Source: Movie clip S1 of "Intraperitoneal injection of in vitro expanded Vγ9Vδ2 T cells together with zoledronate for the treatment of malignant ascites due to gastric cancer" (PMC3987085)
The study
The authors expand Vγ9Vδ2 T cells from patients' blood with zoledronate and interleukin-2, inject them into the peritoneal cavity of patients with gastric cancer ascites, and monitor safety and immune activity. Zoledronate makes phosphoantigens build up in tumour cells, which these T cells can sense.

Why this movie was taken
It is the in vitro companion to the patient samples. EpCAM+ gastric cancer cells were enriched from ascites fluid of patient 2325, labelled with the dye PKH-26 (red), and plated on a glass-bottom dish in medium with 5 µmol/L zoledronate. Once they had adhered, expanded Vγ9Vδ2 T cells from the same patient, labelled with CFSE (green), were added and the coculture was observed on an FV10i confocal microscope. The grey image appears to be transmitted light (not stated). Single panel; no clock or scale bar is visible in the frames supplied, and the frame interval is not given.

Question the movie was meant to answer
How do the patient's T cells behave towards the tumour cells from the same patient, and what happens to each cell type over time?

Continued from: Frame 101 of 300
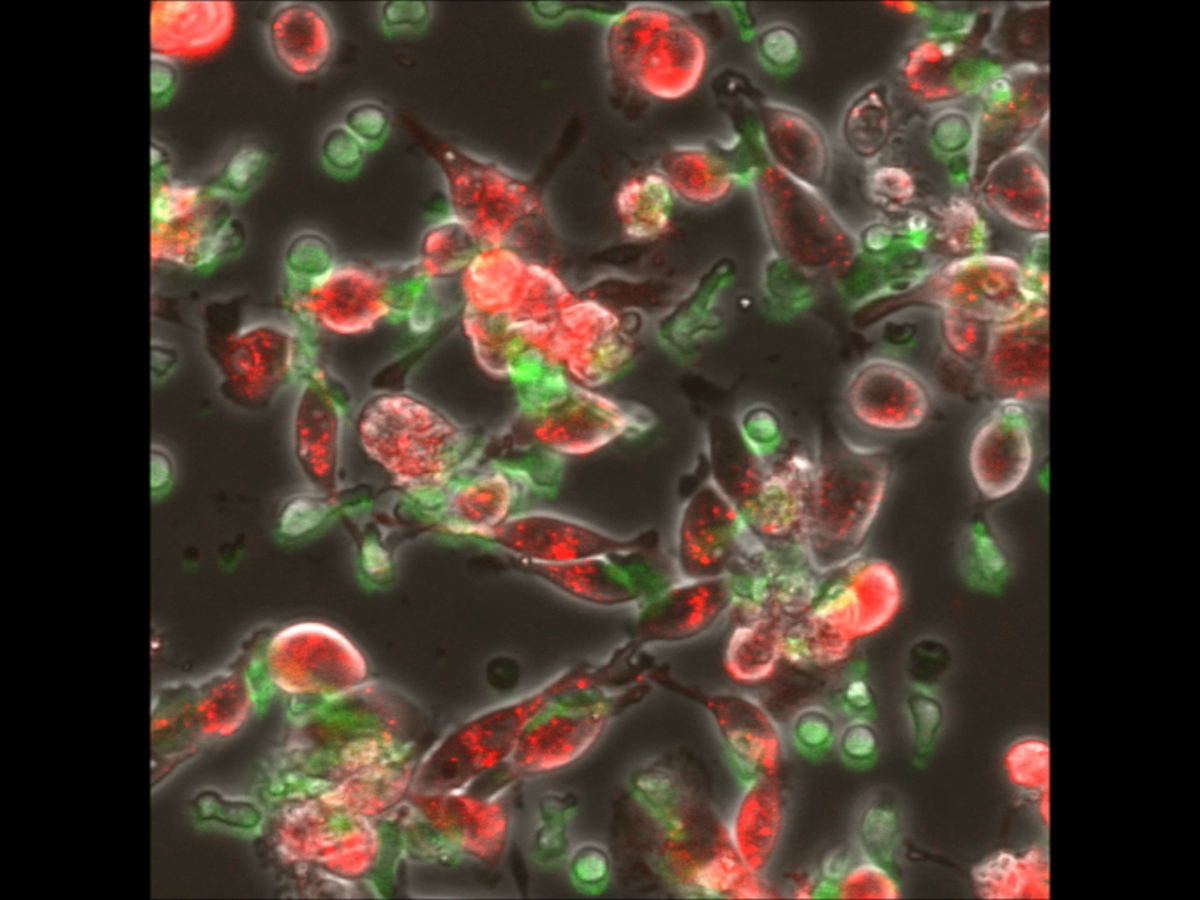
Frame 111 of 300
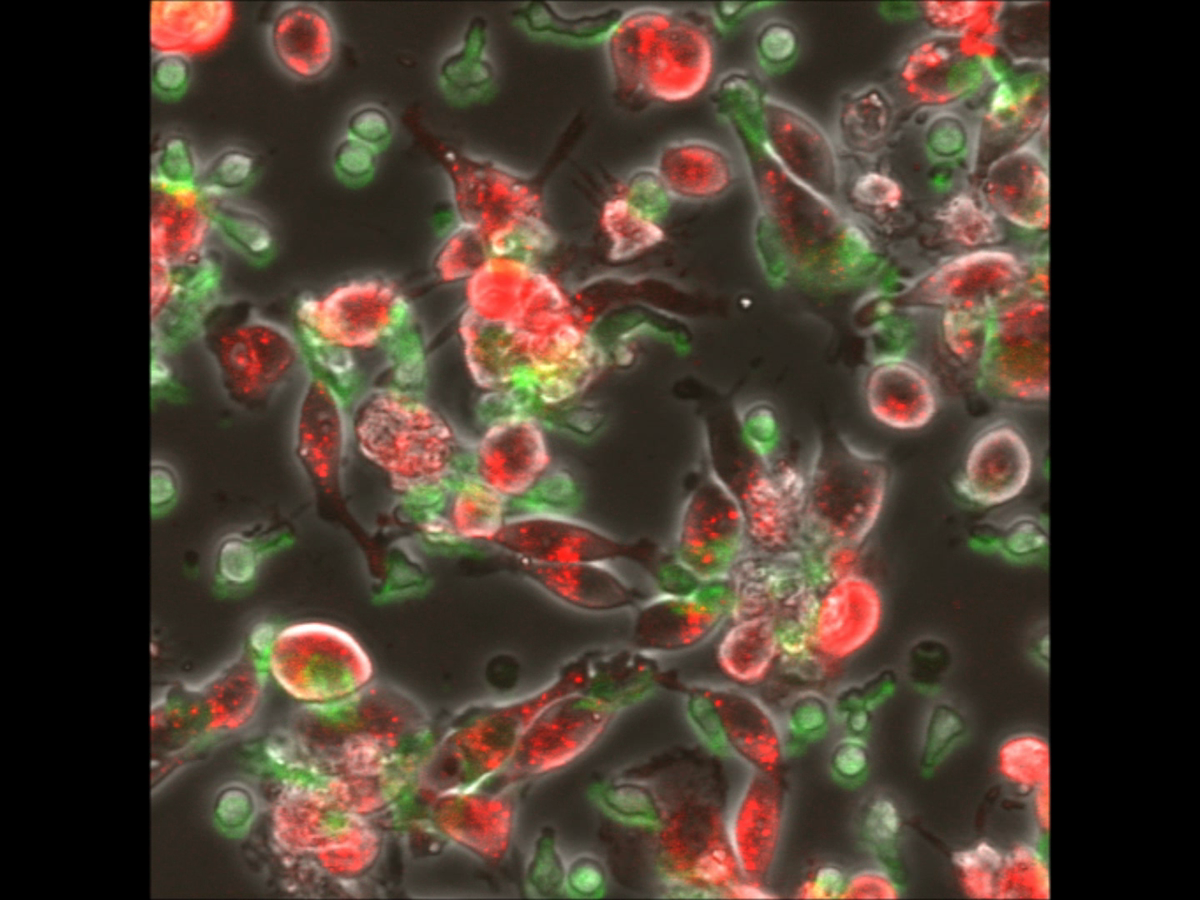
The T cells keep pulling on some targets and releasing others, and the clearest response is loss of tumour-cell adhesion. At the base of the upper cluster, the angular cell retracts its pointed ends into a compact, slightly faceted ball, with T cells still nearby. Actomyosin contraction as adhesions fail would produce this, whether from early caspase activity or a reversible stress response; it shows no clear blebbing yet. The neighbour held by T cells at opposite ends stays contracted, with a fringed edge that could be short retraction fibres or early blebs.

Above and to the right of that cluster, a mottled tumour cell, shrunken since the first frame, still has a T cell pressed against it, and fine strands, probably retraction fibres, fan out from it. An attachment lasting this long after visible damage suggests that a dying cell can keep hold of a T cell.

Release without visible death continues: near the right edge, one tumour cell is smooth and elongated once its overlying CFSE clears, while another loses its tapered end and T cell but stays smooth. The older granular bodies persist.

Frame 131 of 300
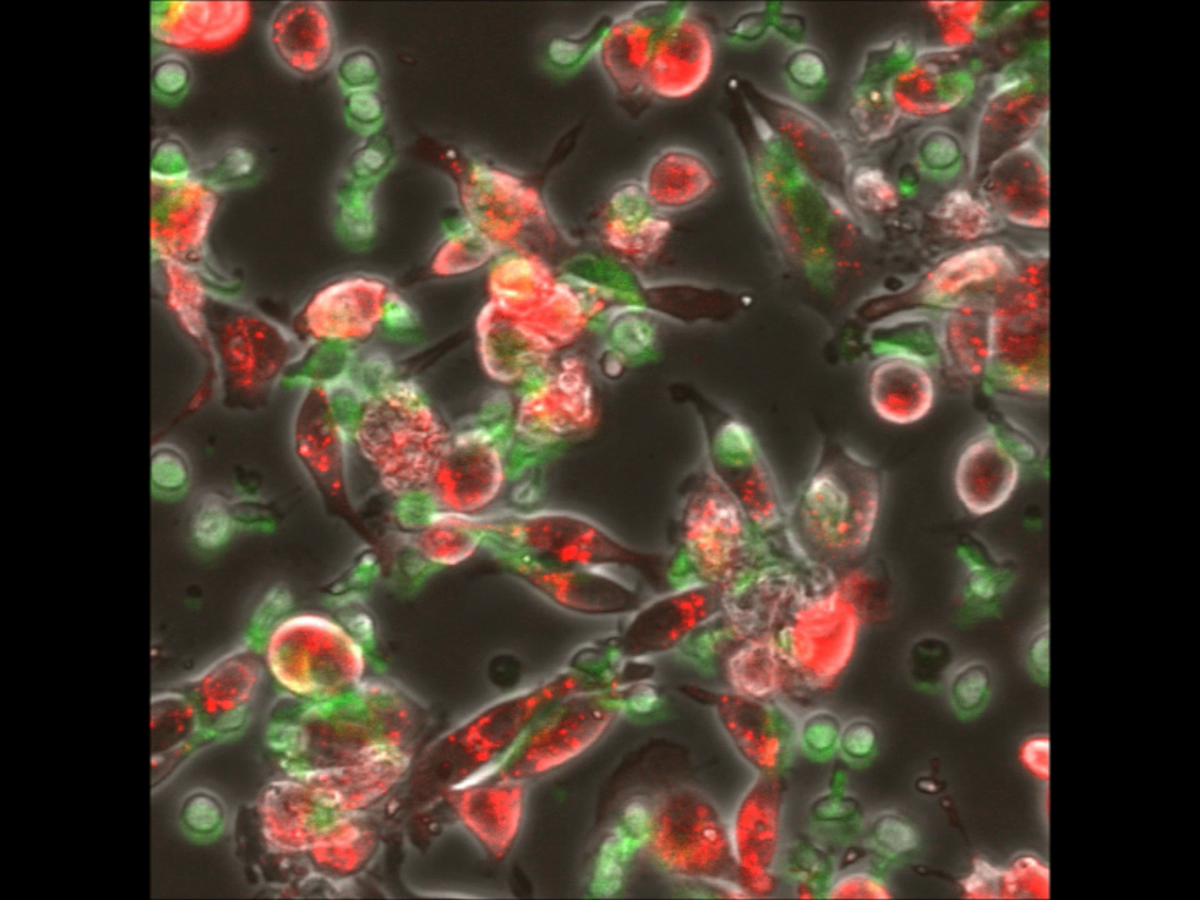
The T cells keep moving between partners, and they uncover further breakdown in an old target while other contacted cells hold their shape. At the lower right of the upper cluster, T-cell signal clears to expose a rough, PKH-26-positive body with rounded blebs, probably the knobbly cell that T cells had covered earlier. This is consistent with apoptosis, in which caspase-driven contraction detaches the membrane from its cortex, though neither caspases nor granules are measured. The shrunken mottled cell to its upper right loses most of its fan of strands and compacts further with its T cell still attached, so its last adhesions have probably failed.

In the central cluster, the older rough body shifts sideways onto the oval cell beside it. Its former place clears to uncover the base of a spindle cell with distinct PKH-26 puncta, so the oval cell is hidden rather than shown to be dying.

The fringed cell held at both ends is smoother now that one T cell has left, so its fringe was probably not lasting damage. The faceted ball becomes rounder against the upper cluster's frothy cell, still without clear blebbing, and the adjoining spindle pair stays intact as a T cell stretches along it.

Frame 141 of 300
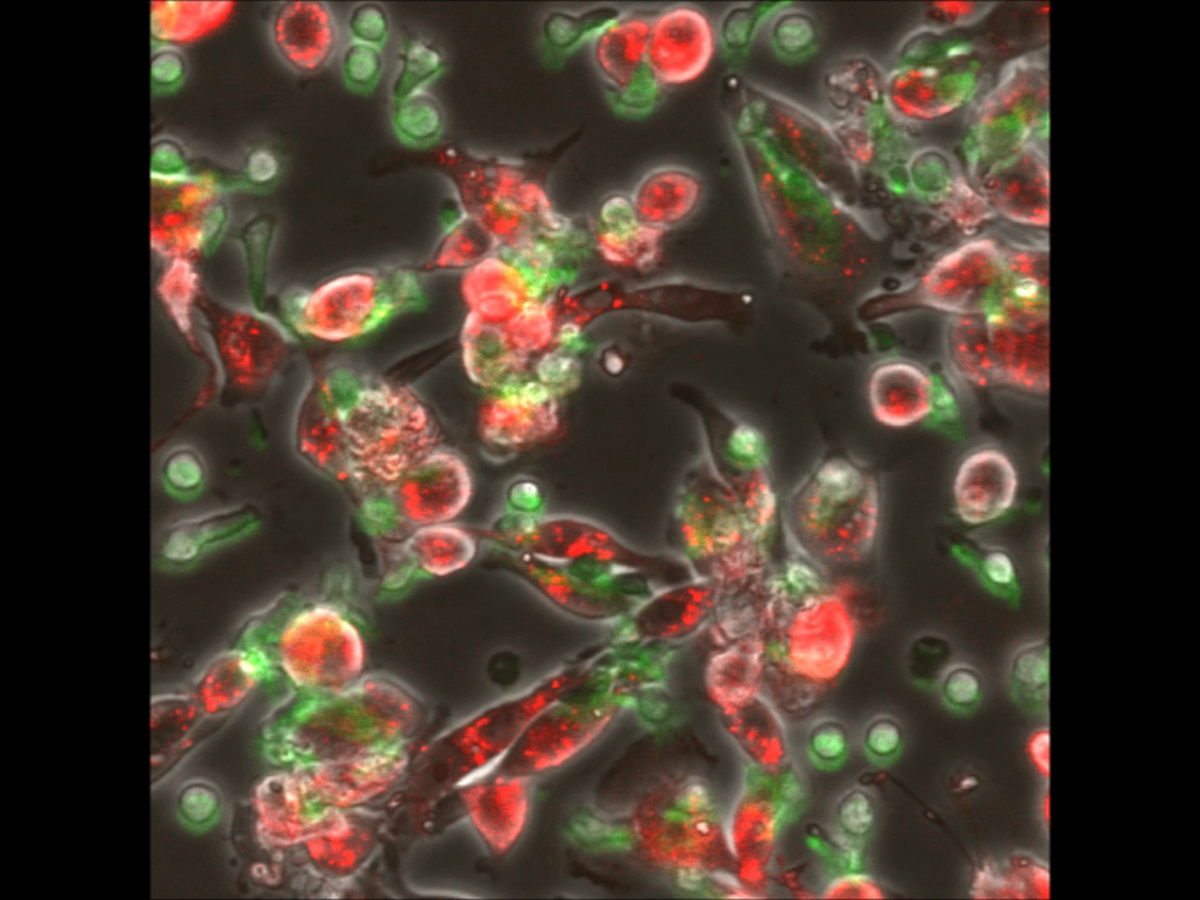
The T cells are regrouping within the clusters, and the tumour cells they uncover differ sharply in condition. In the upper cluster, CFSE signal clears from the angular cell at the top, which is still spread with both processes anchored. T cells also move off a spindle cell to the right, revealing a smooth body with distinct PKH-26 puncta, so both have survived contact so far. T cells now crowd above the blebbed body at the cluster's lower end. Its separate blebs are less distinct, but it stays rough and compact, as expected of a dying cell. T cells may linger on dying targets, since lymphocytes elsewhere often release a target only as it dies.

Beside the frothy cell, a spindle cell withdraws its long lower tail and shortens against it with a T cell on top. Adhesion loss under actomyosin tension would explain this, but it shows no blebbing. The neighbouring ball stays smooth after its T cells leave.

In the central cluster, the damaged material becomes more condensed and granular, while the spindle pair below persists as T cells gather at its upper end.

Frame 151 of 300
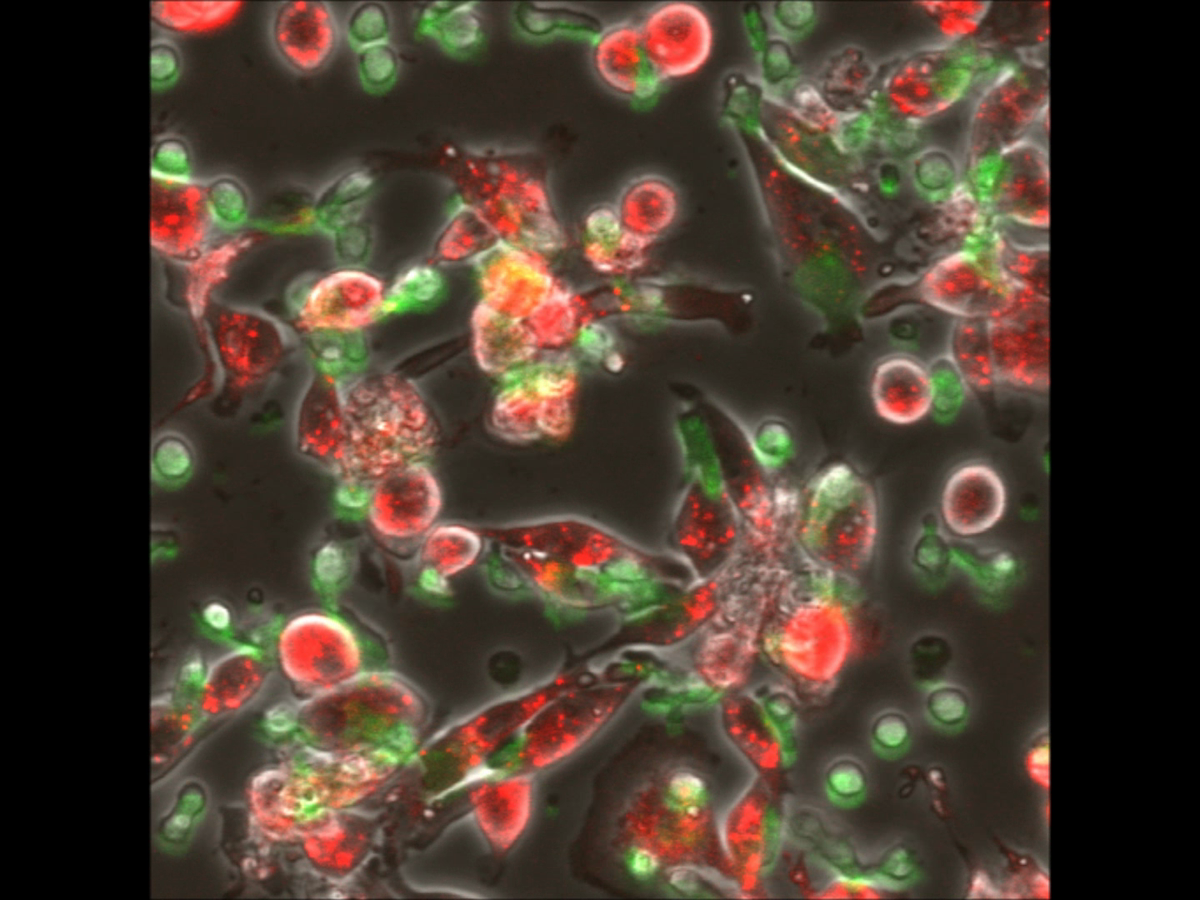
The T cells are exchanging partners again, and many targets come through contact intact. At the top of the central cluster, CFSE signal clears from an angular tumour cell, which is smooth with distinct PKH-26 puncta; a T cell now lies along the process just above it. At the lower centre, a tumour cell widens its thin lamella with T cells still on it. Such spreading needs working adhesions and actin assembly, so this cell is probably healthy. A bright round cell at the lower left also stays smooth once uncovered.

Damage persists alongside. The rough cell in the lower-left group crumples further with CFSE over it, and the blebbed body below the upper cluster is lobed again, as expected of apoptosis. The frothy cell has been left by the T cell on top but remains whole, so damage outlasts that contact without rapid disintegration.

Near the lower right, a long thread extending from a damaged cell buckles and shortens, probably a retraction fibre that lost its anchor.

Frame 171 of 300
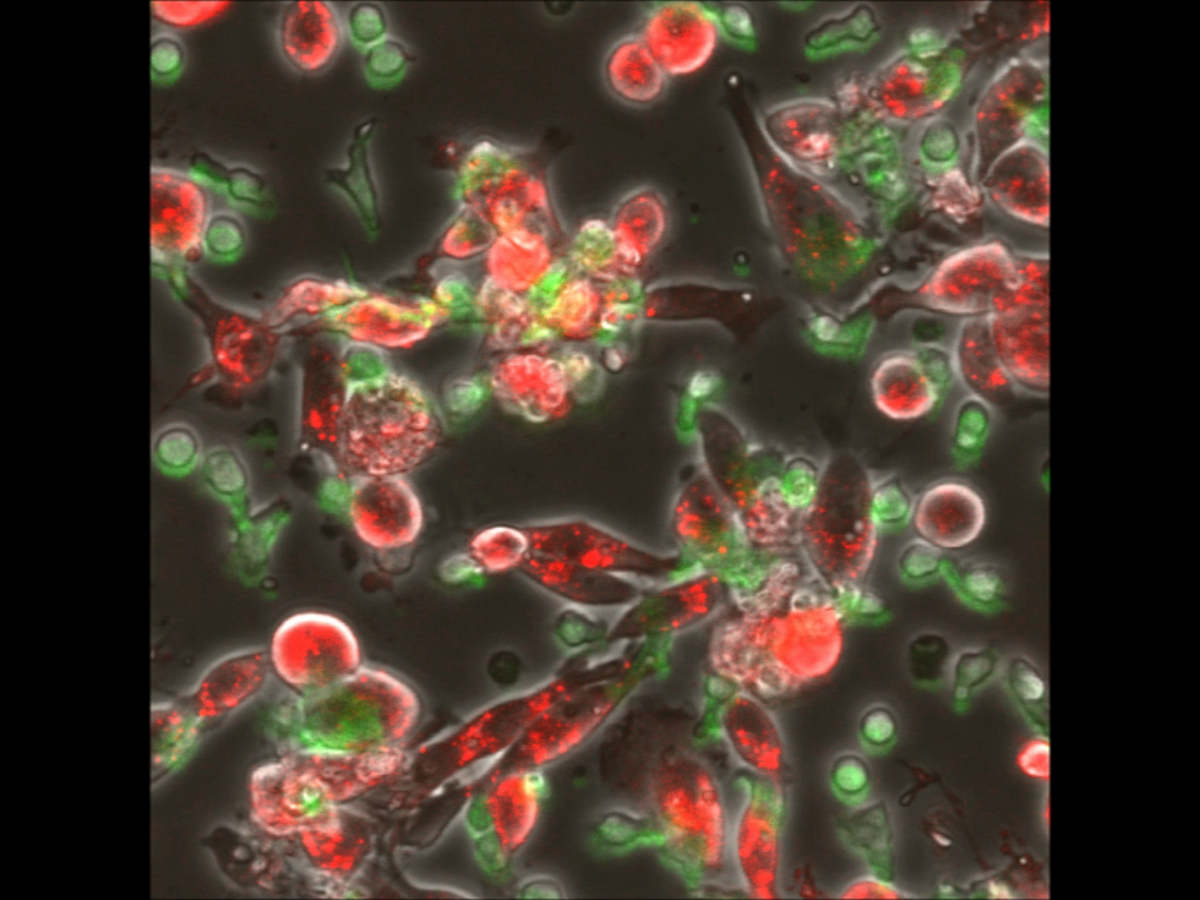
The T cells are moving on from several targets unharmed, while the tumour cells they hold change shape and the dying ones fragment further. In the central cluster, CFSE signal clears from the oval tumour cell, leaving a smooth, tapered body with distinct PKH-26 puncta, although damaged material lies right beside it. The two-lobed spindle cell to its left also stays smooth once uncovered. Its long tip has shortened, and the small round tumour cell at that end lies closer with its T cell still attached, so retraction probably towed them.

Left of the upper cluster, an oval tumour cell becomes elongated and ragged with T cells along it. They may be pulling it or causing early injury, but overlap hides its edges. Below the cluster, the dying body's blebs separate more clearly, while the frothy cell persists.

At the lower centre, the tumour cell that had widened its lamella draws into a spindle as T cells shift off it, keeping only a one-sided lamella. This could be polarisation or retraction, so my "probably healthy" reading is now less certain.

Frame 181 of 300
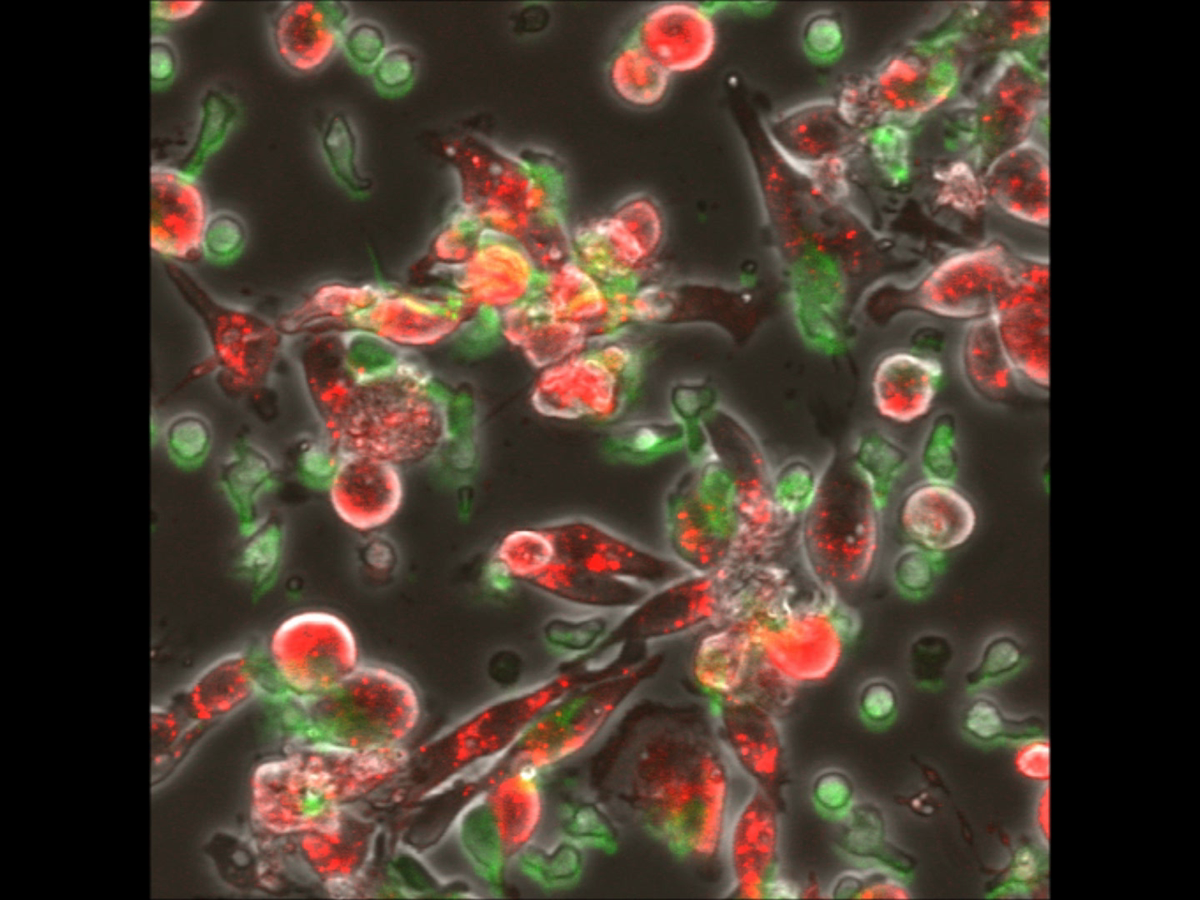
The T cells keep circulating, and one rounded tumour cell near the right side shows possible new injury. It lies below the large tumour cell group, was smooth with a T cell beside it, and now has a knobbly edge, consistent with early blebbing, though the T cell pressing on its rim may distort it. A second rounded cell nearby shows a pale, wrinkled patch inside a rim that is still largely bright, which matches a T cell lying over it better than a failing membrane.

Older damage advances too. The dying body below the upper cluster loses its separate blebs and condenses into a crumpled mass, while the frothy cell becomes flatter and less refractile, perhaps because it is leaking contents.

Resilience continues alongside. At the top of the upper cluster, T cells shift aside from an angular tumour cell that still has its process and PKH-26 puncta. At the lower centre, the cell with the one-sided lamella spreads it into a broad fan with CFSE still at its base, so its earlier narrowing was reversible and living protrusion again seems likely.

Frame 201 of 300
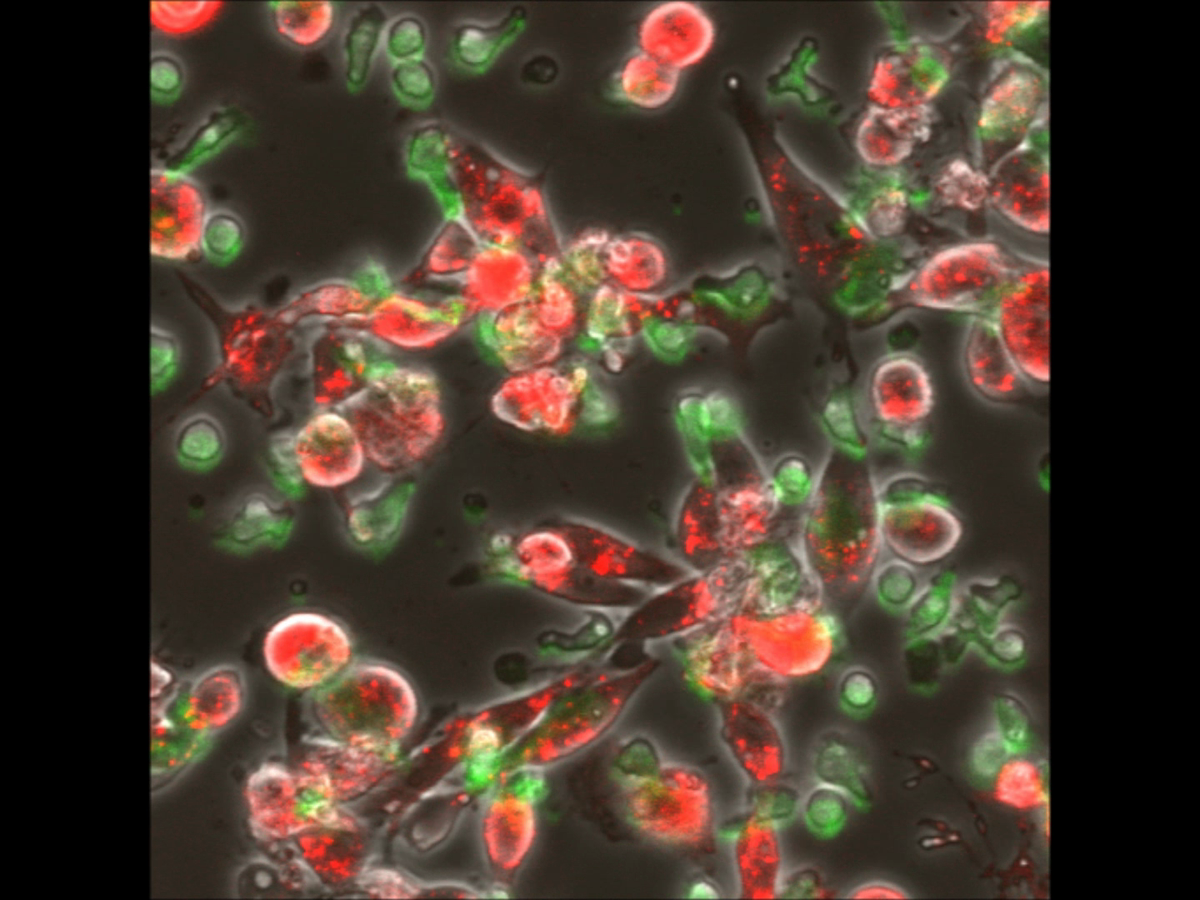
The T cells remain engaged, and tumour cells near them contract unevenly. At the upper right, a smooth, spread oval tumour cell beside T cells and older debris rounds up with rough, bleb-like bodies against it, probably new apoptotic damage, although crowding hides the sequence. On the right of the upper cluster, another oval cell becomes rounder, but the small blebs at its side more probably belong to the shrivelled mottled cell pressed against it, which still has T-cell signal on it.

At the lower centre, the fan-shaped cell first draws its body inward with CFSE signal over it, then loses most of its lamella and becomes compact and uneven. Actomyosin contraction as adhesions fail would explain this; the cell has recovered before, so death is unproven. The ball beside the frothy cell stays smooth at first, then shifts upward and shrinks slightly as CFSE signal appears over it.

Near the right side, the rounded cell that a T cell had overlain shows a smooth, bright rim before another T cell settles on its upper edge. Its neighbour's knobbly edge softens, which weakens the reading of blebbing there.

